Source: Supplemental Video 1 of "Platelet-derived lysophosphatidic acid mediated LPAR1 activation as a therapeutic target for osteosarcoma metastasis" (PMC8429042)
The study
The authors ask whether molecules released by activated platelets, including the lipid mediator LPA, affect human osteosarcoma cells, and test the role of LPA receptors using cultured cell lines, gene knockout, receptor antagonists and mouse models.

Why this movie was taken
It is one of four time-lapse movies made to look at the effect of LPA on osteosarcoma cells. Here MG-63 human osteosarcoma cells are treated with 100 nM LPA; the companion movies show MG-63 cells with PBS (control) and HuO9 cells with LPA or PBS. Single panel, greyscale transmitted light (looks like phase contrast), with no fluorescent marker. The clock at lower right runs from 0:00 to 3:45, most likely hours:minutes, with about 46 distinct frames, so probably about 5 min apart; the units are not stated. It is not stated whether LPA was added just before the first frame. No scale bar is visible.

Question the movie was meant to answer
Do the shape and movement of MG-63 cells change during LPA treatment, and if so how and when?

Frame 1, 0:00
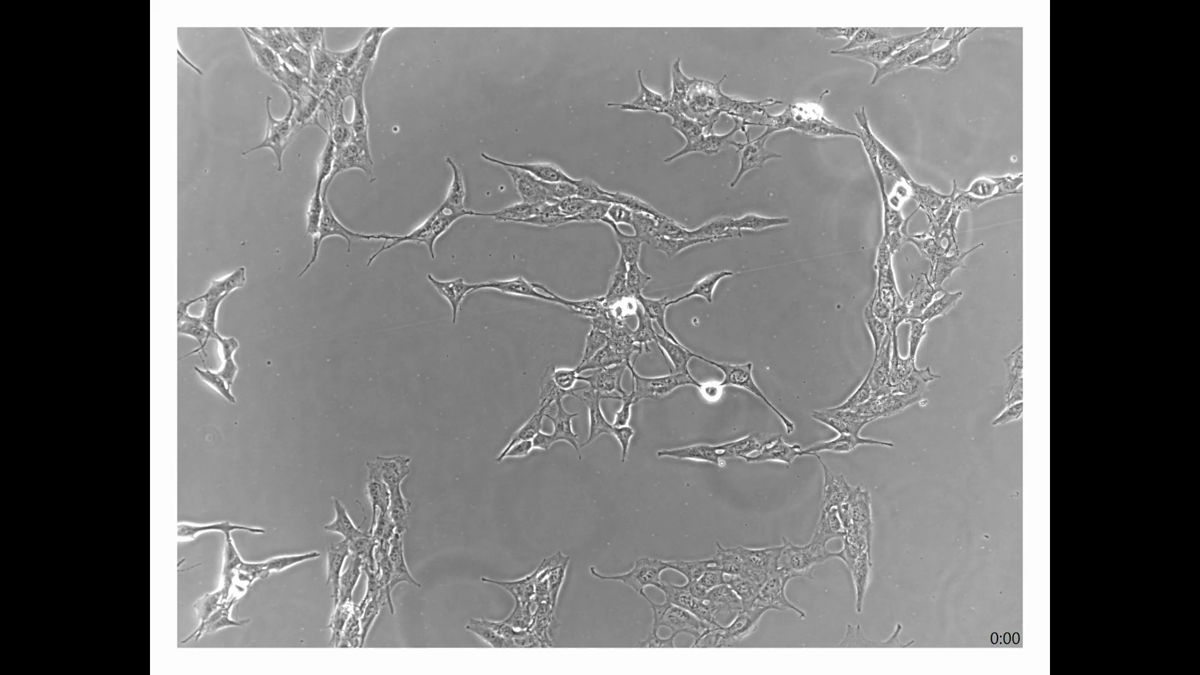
MG-63 osteosarcoma cells are adherent, mesenchymal-like tumour cells that move by pushing out actin-driven protrusions, gripping the substrate through integrin adhesions and pulling the rear along with actomyosin. LPA, which activated platelets help generate, acts on G protein-coupled receptors. In other cells, Gi signalling through PI3K and Rac favours lamellipodia, G12/13 through RhoA and ROCK drives contraction and rounding, and Gq raises calcium. The movie asks which of these outputs, spreading and migration or contraction, dominates at 100 nM.

At 0:00 the cells are sparse and joined into cords and small islands, with much open substrate to move into. Most are spindle-shaped or stellate, with narrow tapering processes, and the concave edges between attachment points suggest that they are under tension. Few show a broad, fan-shaped leading edge, so protrusion looks limited and not strongly polarised. A few bright, rounded cells sit on or within the cords; some, including one in the upper central cord with a dark central bar, are probably in mitosis, while others may be dying or loosely attached, so rounding alone cannot be read as an LPA response.

One frame cannot show motility, and because the time of LPA addition is not stated, this is a starting reference and not necessarily an unstimulated state.

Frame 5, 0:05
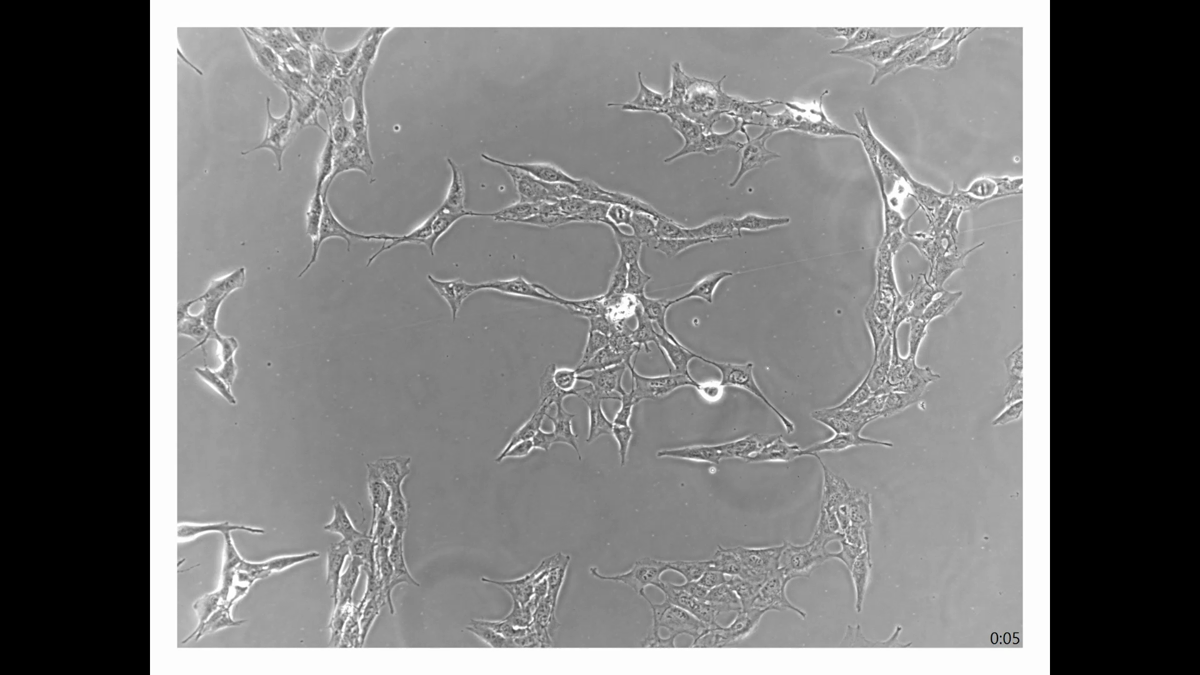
Over these five minutes the MG-63 population keeps its cords, but the cells begin to spread a little into the small spaces they enclose. Most openings inside the islands and cords shrink slightly, including those in the upper right island, the lower right island and the right cord, while outer process tips stay anchored at almost the same points. The PBS companion movie shows no comparable narrowing. This could be an early Rac-driven spreading response to LPA, although the time of addition is unknown. No collective retraction appears. In neuronal and some other cells, LPA acting through RhoA and ROCK can cause rounding within minutes, and that output does not dominate here.

The rest of the activity is in poorly spread cells. The bright cluster at the central junction becomes more irregular and lobed, and the bright pair on the upper right cord becomes lower and more angular. This suggests cortical remodelling, perhaps blebbing or respreading after division, but dying cells could look similar. The rounded cell at the lower left of the central network already carries a plate-like dark bar and does not change, so it is probably in metaphase.

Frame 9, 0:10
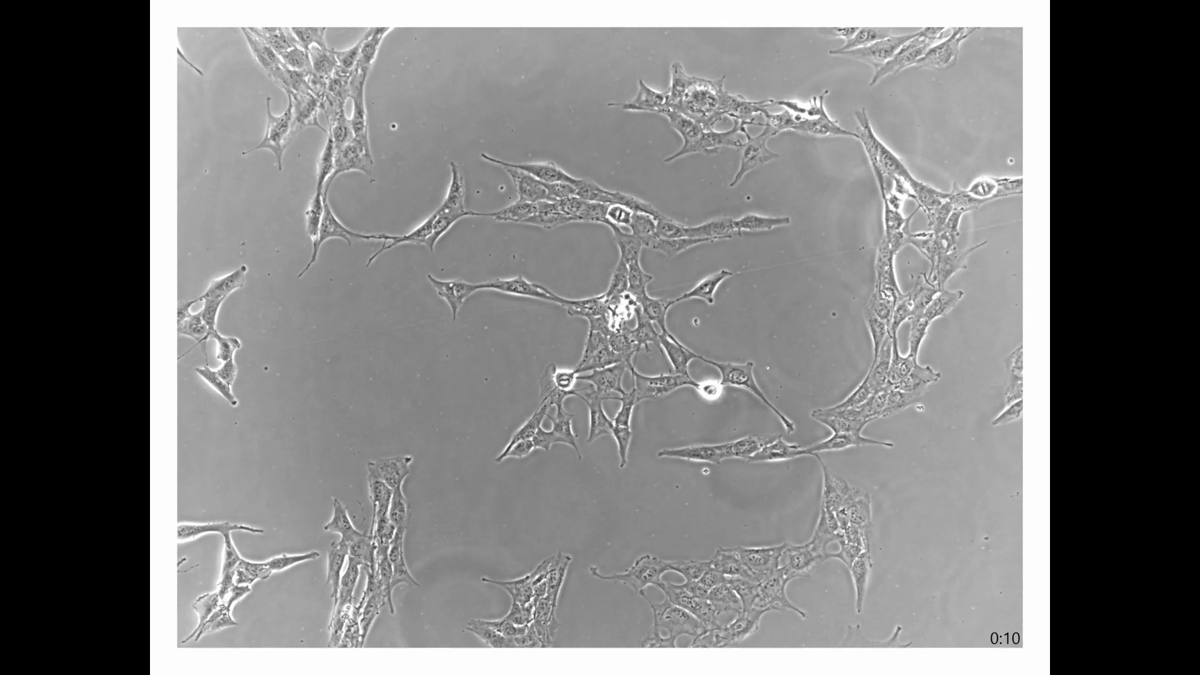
MG-63 cells keep spreading into the gaps between them. The openings in the upper right island, lower right island and right cord narrow further, and bright slits between cells in the lower strand close, so neighbours now lie flush. Several process tips that tapered at 0:05 are also blunter and phase-dark, including tips on the left-hand islands, at the top of the lower left column and along the outer side of the right cord. Small, thick ruffles from local actin assembly would look like this, and the Gi-PI3K-Rac branch of LPA signalling could drive both. Illumination shifts slightly at this step, so the tips alone are weak evidence; the closing gaps are firmer.

Bright, raised material in the upper right cord and lower left island becomes dimmer and lower, suggesting that some cells are flattening, while the central cluster breaks into a coarser, lobed texture. These changes argue against general rounding, and the cords keep their tensed outlines.

The rounded cell in the upper central cord still holds a single dark bar across its middle, consistent with a metaphase plate whose chromosomes have not yet separated. Its shape reflects division, not LPA-driven contraction.

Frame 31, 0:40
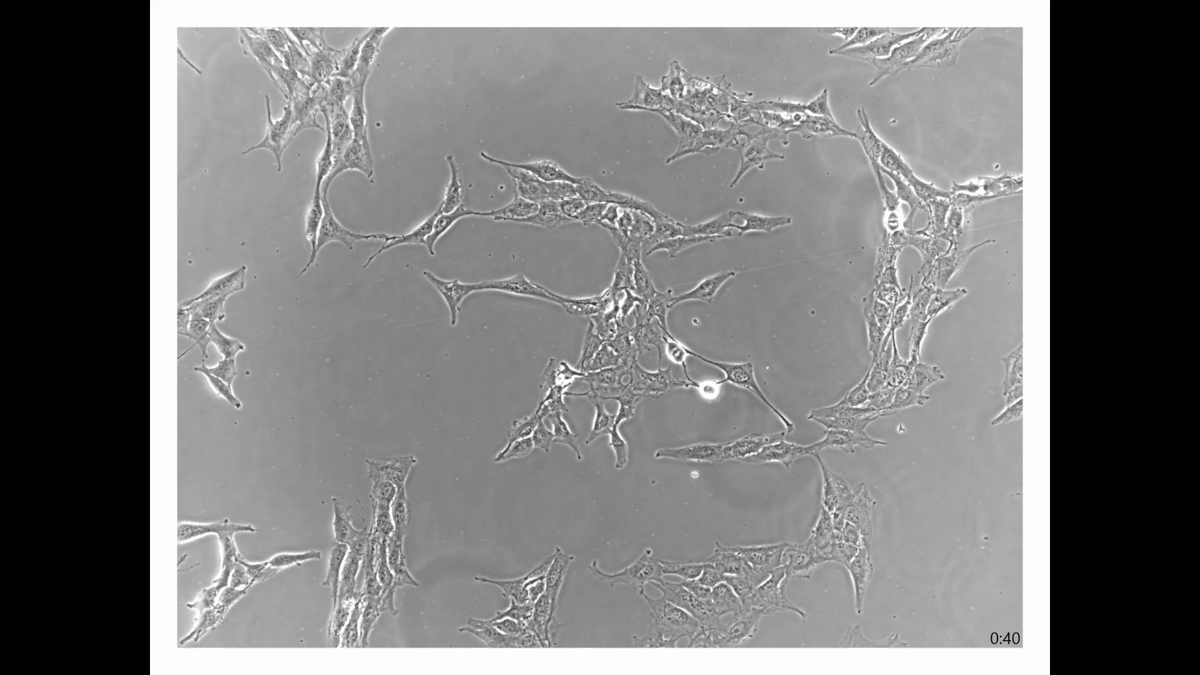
MG-63 cells spread through these thirty minutes and fill much of the space inside their islands. The main opening in the upper right island shrinks to a small remnant, one in the lower right island closes by about 0:35, and the largest in the right cord loses roughly a quarter of its area. Cells of the left-hand islands broaden, and phase-dark ruffles persist at many tips. This supports early actin-driven spreading, as LPA-Gi-Rac signalling could produce, although it takes the form of thin local sheets and ruffles, not one large leading edge per cell. Not every space closes: a slit low in the right cord widens. In the PBS companion, islands change little over the same time.

Division accounts for the fastest shape changes. The metaphase cell in the upper central cord becomes two bright daughters by 0:25, then flattens back into the cord by 0:40. The rounded cells at the lower left of the network and at the far right follow a similar course. Daughters probably respread as cortical tension falls and integrin adhesions rebuild. The central cluster also lowers, favouring respreading over death. Two other cells, in the right cord and above the persistent bright cell, round up and show dark bars, consistent with metaphase plates. These cells were probably already committed to division, so LPA need not have triggered it.

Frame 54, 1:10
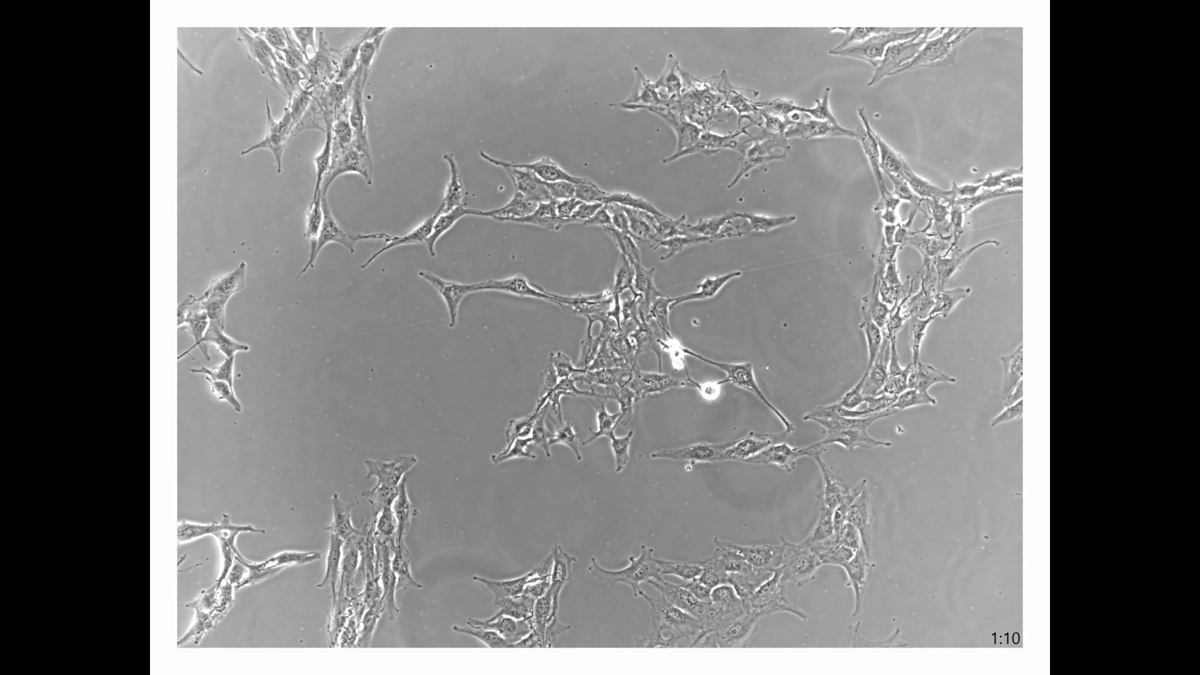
MG-63 cells now reverse their early spreading: they begin to draw in their bodies and pull apart from neighbours while many processes stay anchored. In the upper right island the main opening, nearly closed at 0:40, reopens from about 0:45 and is larger than at the start by about 1:10. Gaps also widen in the lower right cord and lower left column, and the central stalk narrows. The change is uneven, because the largest opening in the right cord keeps narrowing. Several outer tips advance slightly, including those on the upper central cord and the left arm, so this is elongation and loosening rather than wholesale retraction. Actomyosin tension with weakened cell-cell contact, perhaps through LPA-RhoA-ROCK together with local protrusion, would fit. The PBS movie shows no similar loosening at this time, which makes ordinary motility a weaker explanation.

Division continues alongside. The metaphase cell in the right cord divides first, by about 0:50, and its daughters are flattening by 1:10. The one above the persistent bright cell stays rounded until about 1:00, then splits into two bright daughters. The persistent bright cell does not divide or spread; it may be delayed in mitosis or poorly attached.

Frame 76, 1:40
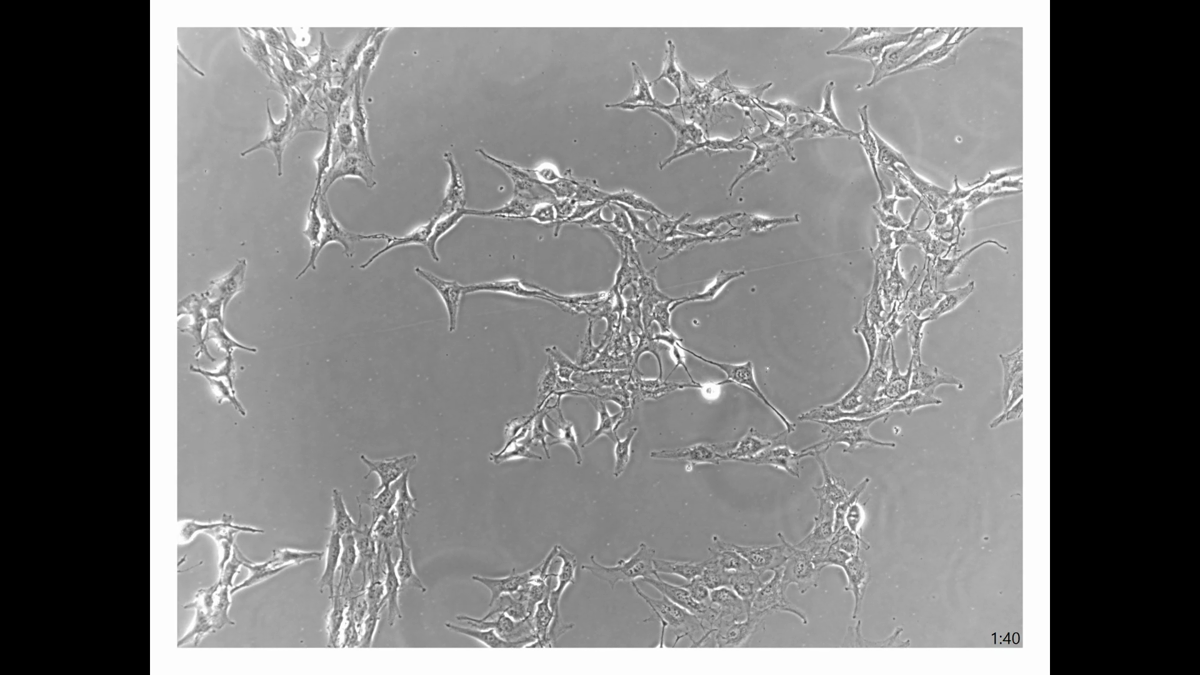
MG-63 cells carry the loosening further, drawing their bodies in while outer processes hold or lengthen. The upper right island opens toward a ring of narrow cells, its main gap more than doubling, and its upper process reaches farther out. A smooth oval opening forms in the central network, bordered by a taut, arched process. The right cord behaves differently: its largest opening narrows as cells and thin processes push into it, so separation is not uniform. Several free tips advance a little, including those on the right cord, so tension and protrusion seem to act together. RhoA-ROCK contractility with local Rac-driven extension could explain this. Broad lamellipodia remain absent, and most cells change shape more than they travel.

The daughters above the persistent bright cell respread quickly, becoming narrow and tapered by about 1:25. New cells round up in the upper central cord and at the top left, and one in the lower right island shows a central bar consistent with a metaphase plate. Scattered rounding therefore still looks mainly mitotic. The persistent bright cell stays round.

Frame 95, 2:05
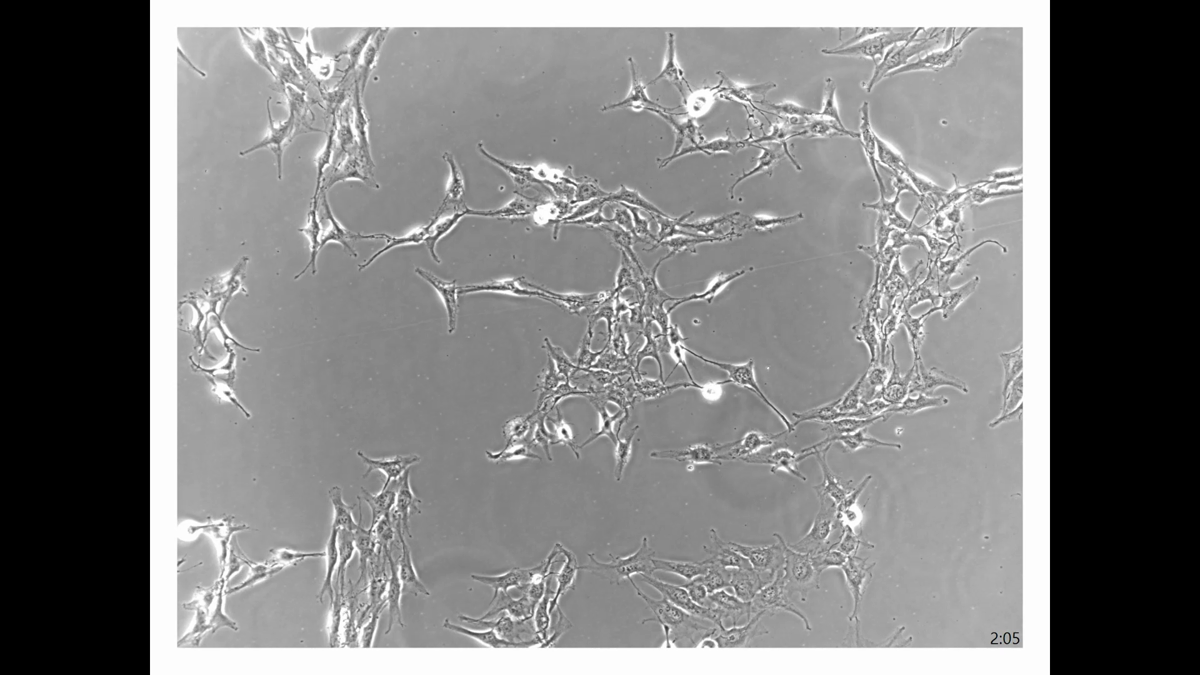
MG-63 cells keep pulling their bodies together, and contacts between them are thinning into strands. In the upper right island, sheet-like cell areas give way to narrow bodies linked by fine, beaded threads, probably retraction fibres or stretched contacts. The central stalk splits into separate taut strands, and cells in the lower strand become compact bodies joined by thin bridges. Raised, phase-bright bodies now become common, whereas their extent stays nearly level in the PBS companion. Outer tips mostly hold, which fits contractility against persistent adhesions, as LPA-RhoA-ROCK signalling could produce; in ovarian cancer cells, LPA raises myosin light-chain phosphorylation and gives smaller, contracted cells [PMC10091871]. The cells still travel little.

Part of the upper right opening has another cause: a cell on its edge draws in and brightens at about 1:50, then becomes oval with a dark internal bar by 2:00, consistent with mitotic rounding. The two rounded cells in the upper central cord become paired lobes, the upper by 2:00 and the lower by 2:05, confirming division. The lower right metaphase cell is still round and undivided, with its dark bar visible. The persistent bright cell remains round.

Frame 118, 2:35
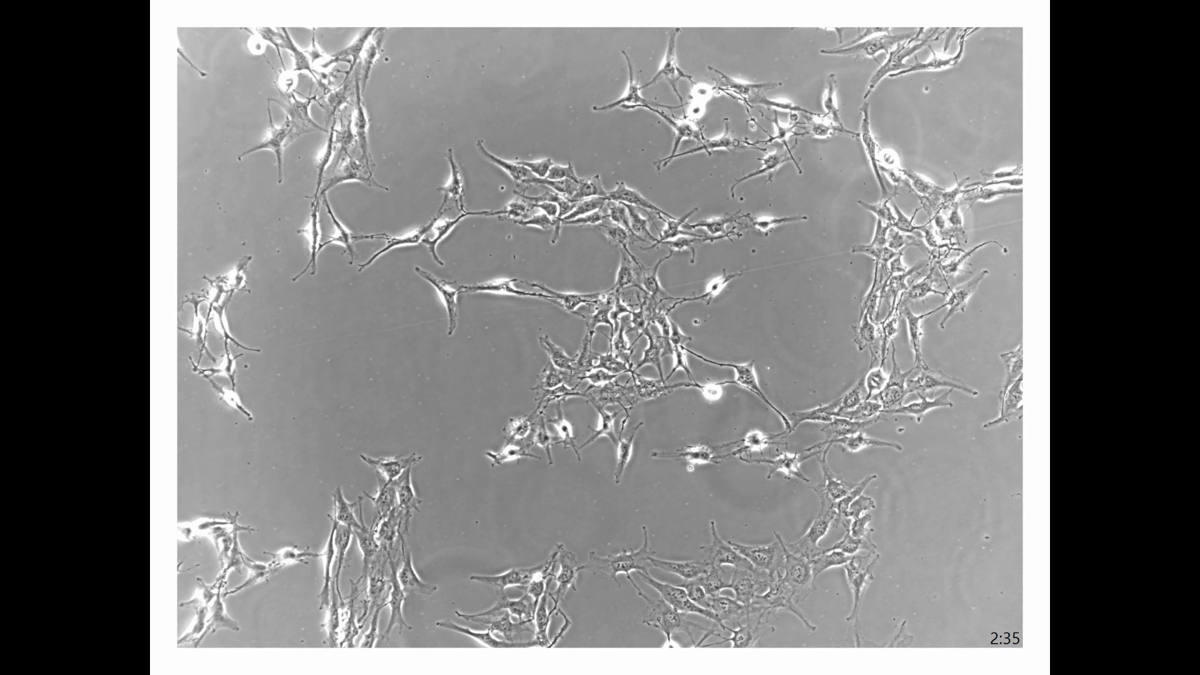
MG-63 cells keep compacting, and some now take a stellate form: a small, raised, phase-bright body with fine processes radiating to anchored tips. This is clearest in the right part of the upper right island and in the lower strand, where one body becomes nearly round yet keeps its thin extensions. Those extensions are probably retraction fibres left as actomyosin draws the body in. RhoA-ROCK signalling could drive this, but weakened spreading, or stress unrelated to LPA, could look similar. Stellate bodies are not unique to LPA, since the PBS companion contains them from its start; the distinctive feature here is the transition. The lower right island stays comparatively flat, so the response is uneven. Most outer tips hold, although the arm right of the central stalk shortens slightly as its cell body thickens. Net migration remains small.

Division continues separately. The lower right cell splits at about 2:10, and its daughters, like those in the upper central cord, flatten by about 2:20-2:25, showing that cells can still respread. The rounded upper right cell divides only between 2:30 and 2:35. Two more, atop and at the base of the right cord, round up and show plate-like bars from about 2:15 and 2:25. The persistent bright cell is unchanged.

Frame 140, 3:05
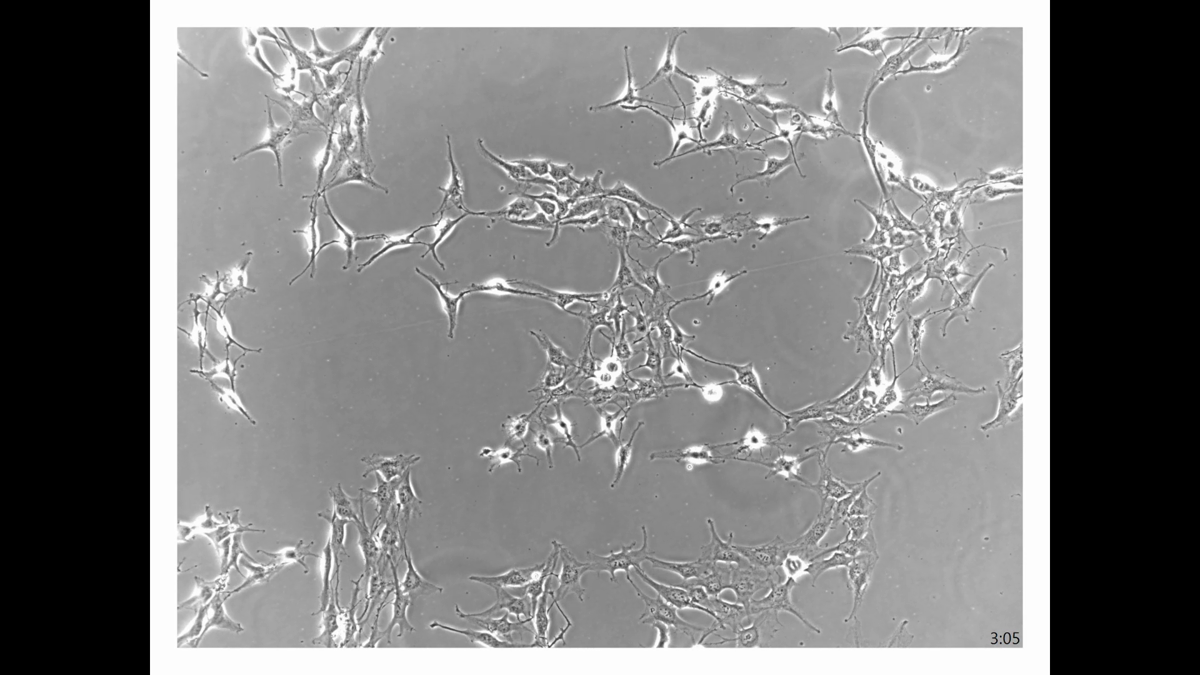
MG-63 cells continue to compact and stretch their contacts, but more slowly, while the fastest shape changes come from division. Cell bodies in the central network and lower strand stay small and phase-bright, with fine processes still attached, and the lower openings in the right cord become wider. Some tips extend outward, notably the upward arm left of the upper central cord and spiky processes along the right cord, whose top now reaches the group above it. Contraction therefore coexists with narrow protrusion, which fits combined RhoA-ROCK and Rac- or Cdc42-type activity, though neither was measured. Net travel stays small.

The upper right daughters respread only partly: the lower one is elongated by 3:05, but both remain raised and bright. The mitotic cell atop the right cord divides at about 2:50 and the one at its base at about 2:55; the base daughters lower by 3:05 as the cell beside them begins to brighten and round. In the central network two neighbouring cells round up together, each with its own plate-like bar by 2:45, and lie side by side as a round pair at 3:05, still undivided. Another cell rounds in the lower right island from about 2:45. Respreading at the cord base argues against general loss of adhesion, though it is weaker in the upper right island. The persistent bright cell is unchanged.

